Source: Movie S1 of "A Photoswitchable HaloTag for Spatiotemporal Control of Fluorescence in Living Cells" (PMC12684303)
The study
The authors insert a blue-light-sensitive LOV2 protein domain into HaloTag, a self-labelling protein tag, and test in purified protein and in living cells how illumination affects a fluorogenic rhodamine dye bound to the tag.

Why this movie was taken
It belongs to the live-cell tests of repeated use of the tag. Living U2OS cells express the engineered tag (variant psHaloTag1a) fused to histone H2B, which targets it to the nucleus, and are labelled with the dye JF635-HaloTag ligand. The grey signal is most likely the deep-red dye fluorescence (channel not stated in the frames). Single panel. The cells go through cycles of 450 nm illumination followed by incubation in the dark; the dark periods were kept shorter than full recovery needs. There are 40 frames, which would fit two images per cycle over 20 cycles, but this is inferred. A cycle number is printed on the first frame and not on the last. Frame interval and scale bar length are not given.

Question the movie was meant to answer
How does the fluorescence of the labelled nuclei behave within each light-dark cycle and across many cycles?

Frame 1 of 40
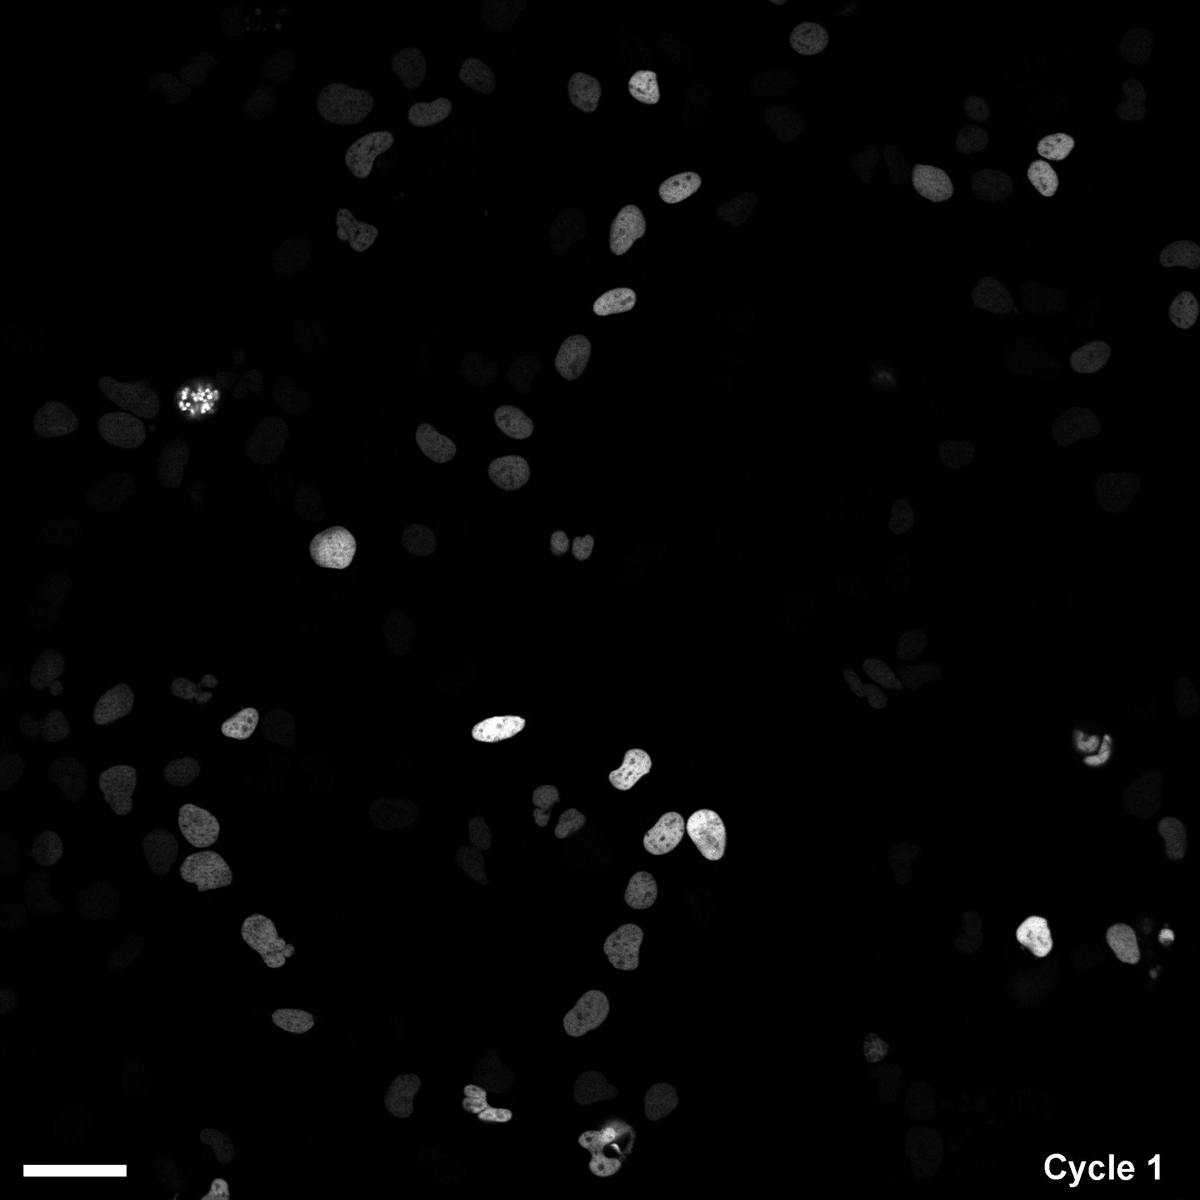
These U2OS cells carry psHaloTag1a on histone H2B, so the tag is built into chromatin and holds JF635 there through a covalent bond. JF635, like other fluorogenic rhodamines, switches between a closed, non-fluorescent form and an open, fluorescent one, and the HaloTag surface normally favours the open form. In LOV2 domains, blue light bonds the flavin to a cysteine and loosens the flanking helices; in the dark the bond breaks and the fold returns. The experiment asks whether this motion, passed into HaloTag, shifts the dye's equilibrium, and whether the protein can repeat it when each dark period is too short for full recovery.

At cycle 1 the dye is already fluorescent in many nuclei. The signal fills the chromatin and spares rounded gaps, probably nucleoli, while the cytoplasm stays dark, as expected for H2B-bound tag. Brightness varies widely between neighbours, most likely because cells express different amounts of the fusion, so each nucleus should be compared with itself. Several nuclei are lobed or fragmented. In one cell on the left, the chromatin is packed into many separate, intensely bright beads within a round outline, which could be condensed chromosomes in early mitosis or the chromatin of a dying cell. This single frame cannot show whether the tag is in its dark-adapted or illuminated state.

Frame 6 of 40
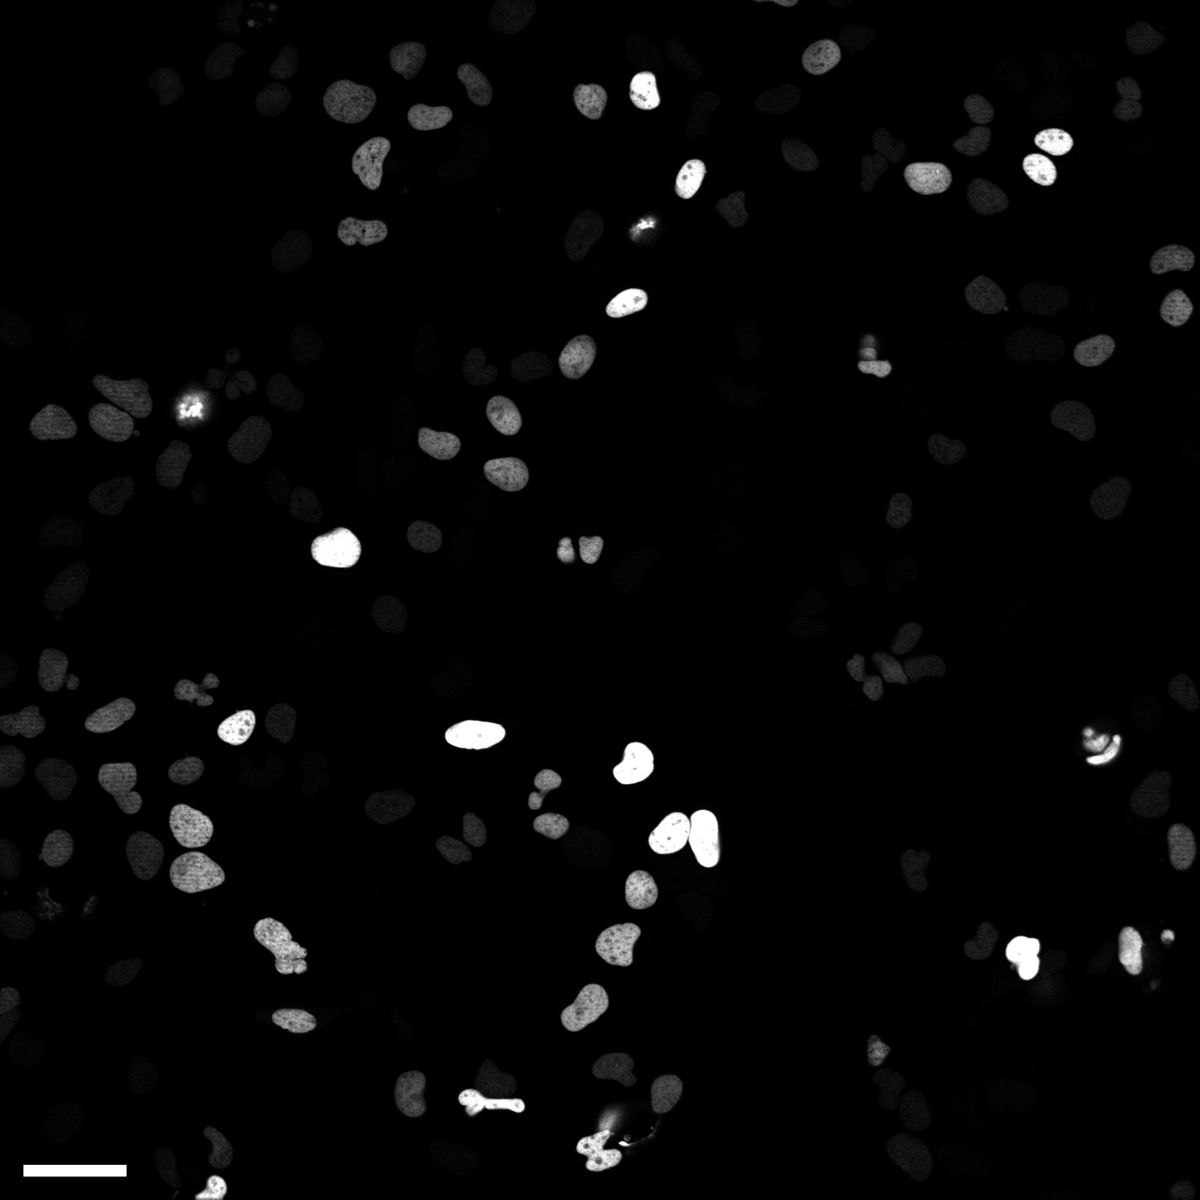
The tag switches its dye between a dimmer and a brighter state, and it does so reversibly. All through the field, nuclei brighten about 2.1-fold within each of cycles 1 to 3 and drop back before the next cycle begins, with neighbours changing by almost the same factor despite different expression. Since frame 1 matches the low phases, it was most likely the dark-adapted state. The bright phase probably follows the 450 nm light: LOV2's loosened helices would push HaloTag toward a shape that favours the dye's open form, and the dark would undo it. Return to low signal and renewed brightening fit a shifting equilibrium, not dye loss or bleaching.

Neither peaks nor troughs drift yet. The second trough equals the first, so the shortened dark period leaves no measurable build-up. Display saturation hides the true peaks of the brightest nuclei.

The chromatin also goes through mitosis while the tag works. Right of the upper centre, one condensed mass splits into two sets within cycle 1, and by cycle 3 the sets form two lobed bodies, so that cell divides. An upper nucleus condenses over cycles 2 and 3 into a compact, irregular chromatin mass, probably entering mitosis, though cell death is possible.

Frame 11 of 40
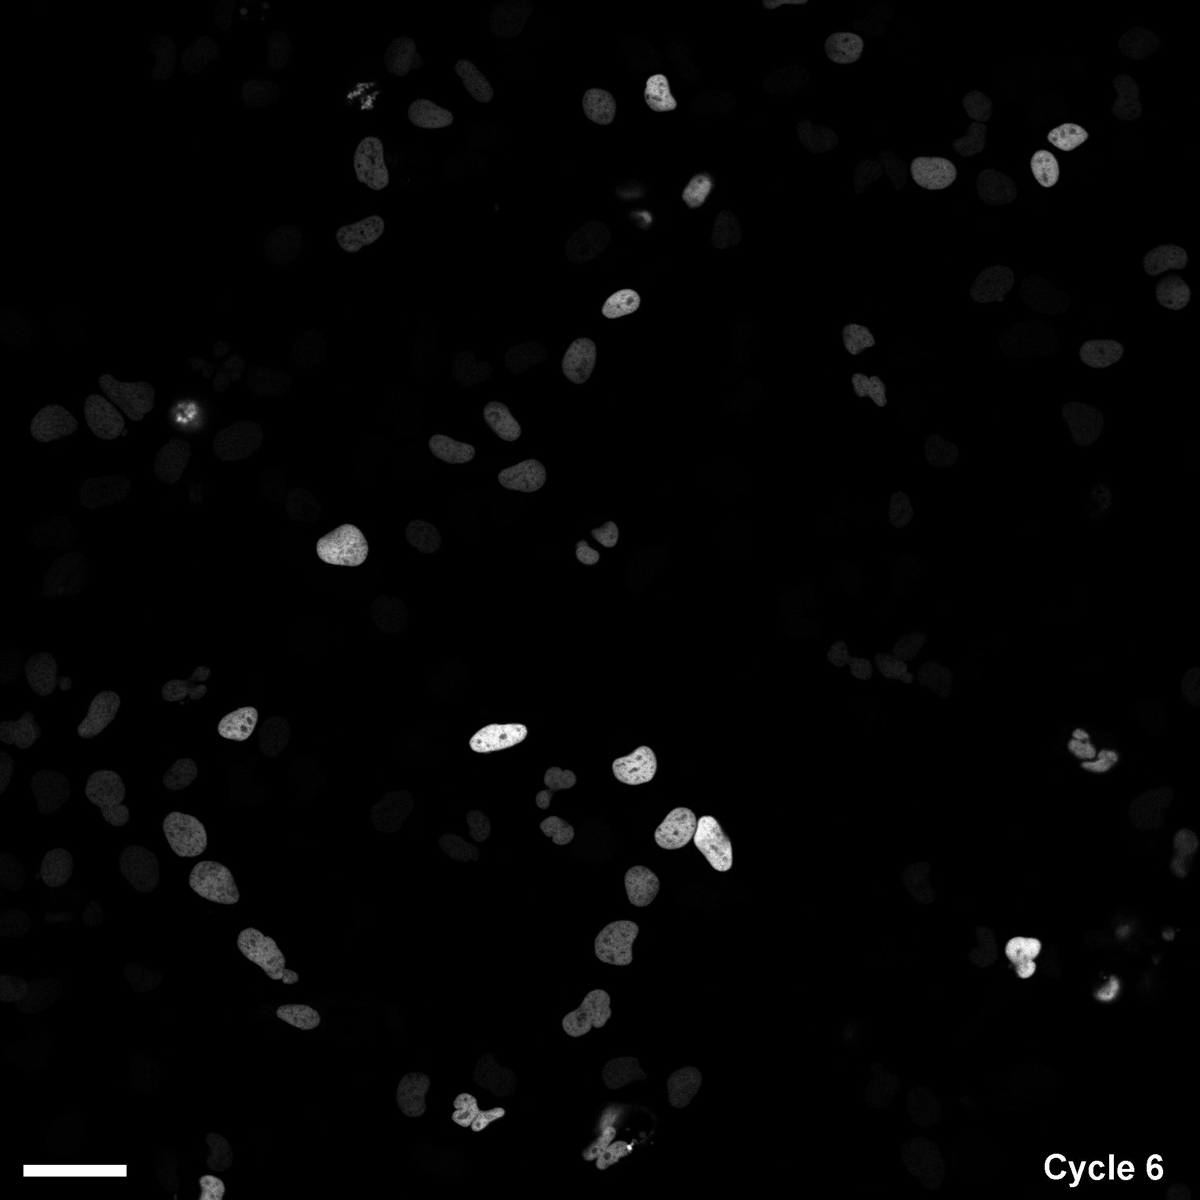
The tag keeps switching through cycles 4 and 5 and is back in its dim state at cycle 6, so the drop from the previous frame reflects phase, not lost dye. Steady nuclei still change about 2.1-fold, with no drift in peaks or troughs. They move about half as far while brightening as while dimming, so the longer wait falls between a bright image and the next dim one, as expected if that gap is the dark incubation. This reflects the imaging schedule and does not measure kinetics. In oat LOV2 the flavin-cysteine bond lasts about 80 s, and mutations move this from seconds to over half an hour (PMC3903614). The persistently clumped chromatin on the left switches too, so the response does not require interphase chromatin.

The upper condensed nucleus separates into two masses by cycle 5, and in cycle 6 they stay apart while one goes out of focus. This favours mitosis over death. The cell that split in cycle 1 now has two smooth, lobed nuclei. Another upper nucleus condenses into irregular clumps during the latest dark period, probably also entering mitosis. A lower-right nucleus condenses into clumps before cycle 5, opens into a rosette with a clear centre, then blurs; this could be a cell rounding up for mitosis or early death. The small bright bodies beside it were already present in cycle 1.

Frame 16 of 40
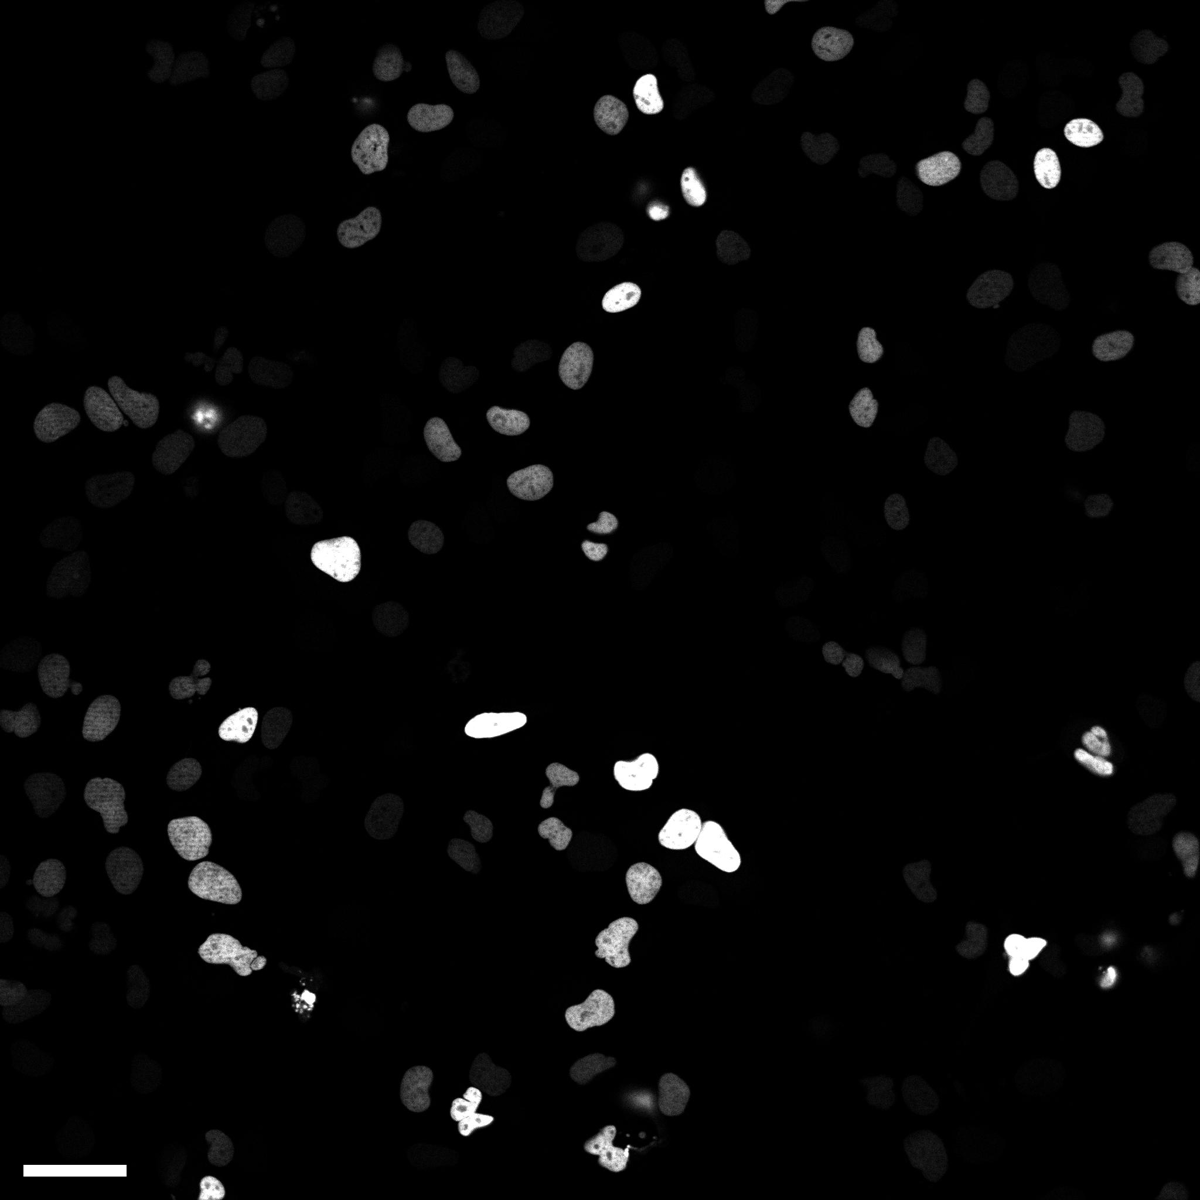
The tag is again in its bright state, at the lit phase of cycle 8, after completing two more full reversals. Nuclei across the field brighten together in cycles 6, 7 and 8 and dim between them, with nucleolar gaps filling in only where the display saturates. Unsaturated nuclei still change about 2.1-fold. Their peaks and troughs are both within a few per cent of the start, so neither dye loss nor tag fatigue is obvious, and no light-state LOV2 visibly builds up despite the shortened dark periods.

Several condensed cells move partly out of the imaged plane, so their fates stay open. In the second upper nucleus, which condensed before cycle 6, most of the chromatin blurs and only small sharp specks remain in view; the cell may be rounding up in mitosis, with a few stray chromosomes, or dying. A smooth nucleus at lower left collapses into clumps during the dark period before cycle 7, then becomes a compact mass with small bodies scattered around it, which fits either chromosomes that have failed to gather or apoptotic fragments. Its chromatin still switches. Of the two masses that separated in cycle 5, one stays compact and sharp while the other is only a faint blur. Most neighbours look unharmed.

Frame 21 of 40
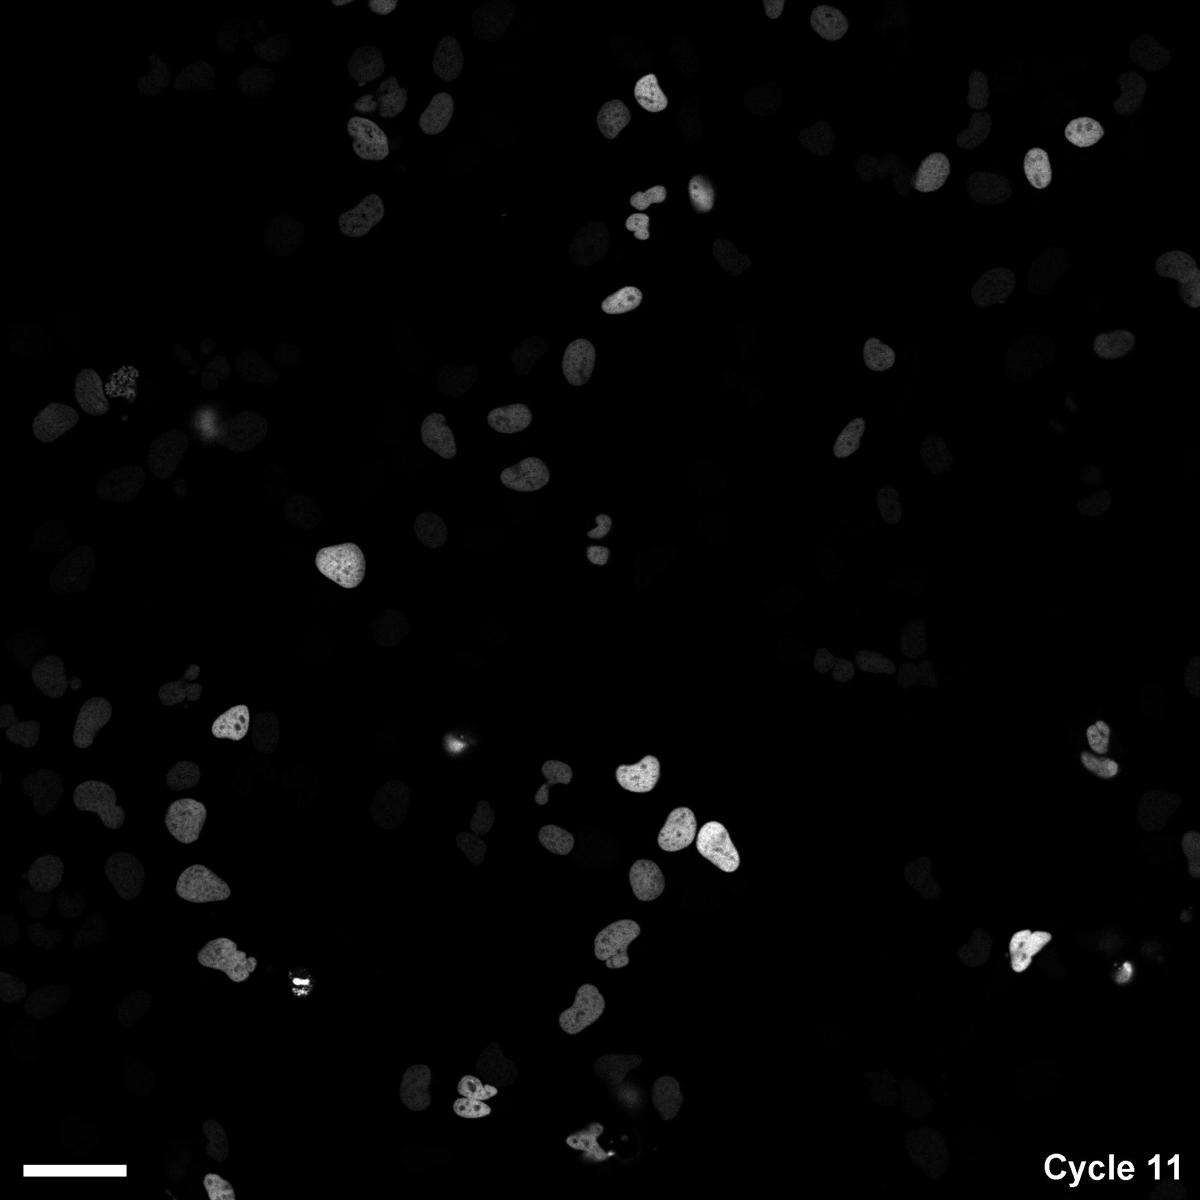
The tag completes two more full reversals and returns to its dim state at the start of cycle 11, so the fall since the last note is again dark reversion. Nuclei still brighten about 2.1-fold in cycles 9 and 10, and their summed signal matches the start, so neither fatigue nor build-up of light-state protein is evident halfway through.

Cells leave mitosis with irregular nuclei. Near the top, the two masses that separated in cycle 5 expand into lobed nuclei with visible chromatin texture, as daughters do. The second upper cell, whose chromatin had blurred, also re-forms a lobed nucleus in cycle 9 with a small round body nearby, probably a micronucleus. Mitosis therefore fits it better than death. Near the right margin, a dim chromatin plate in cycle 10 has split into two sets by cycle 11, an anaphase.

The lower-left cell gathers its chromatin into a dense bar flanked by clumps on both sides, which fits a metaphase plate with unaligned chromosomes better than apoptosis. On the left, one nucleus turns granular during the latest dark period, possibly prophase. A bright elongated central nucleus contracts within cycle 9, blurs, then shows as one compact body, so that cell probably rounds up, in death or mitosis. Its signal change therefore differs from the shared switching.

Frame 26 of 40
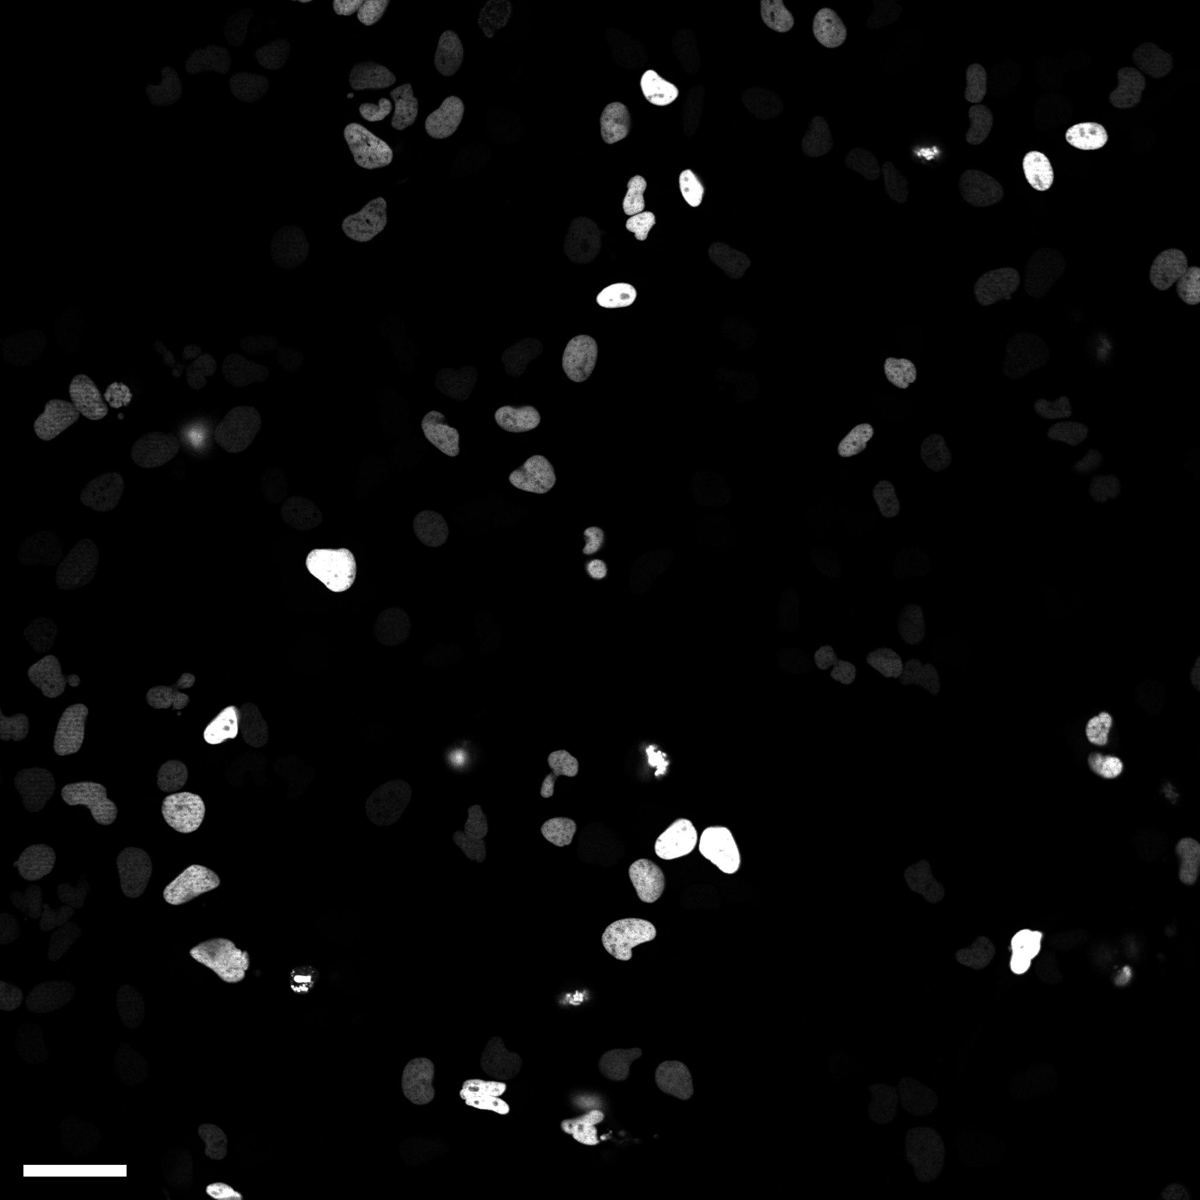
The tag keeps working through cycles 11 and 12, and at cycle 13 light has again moved JF635 toward its fluorescent form. Steady nuclei still brighten about 2.1-fold. Their mean brightness is now about 5% below the start in both states while their summed signal is unchanged, so the same dye may simply be spread over slightly larger nuclei. This does not indicate tag fatigue.

Cells are meanwhile reorganising their chromatin. The second upper cell's other daughter comes into focus in cycle 11 as a second lobed nucleus, which settles that it divided. The dim chromatin sets near the right margin round up into rings and then nuclei, completing their division. At least five nuclei condense: one at upper right, which becomes plate-like, one at lower centre, one near the lower bright pair, and two near the right margin. They are probably entering mitosis, though death is possible. The granular left nucleus becomes clumps and then one small, lumpy body without a clear sister, so its fate remains open.

The lower-left cell keeps its bar and flanking clumps through every cycle here, as in a stalled metaphase. Several nuclei condense substantially between a dim image and the following bright one, so even that shorter gap is long enough for prophase to progress.

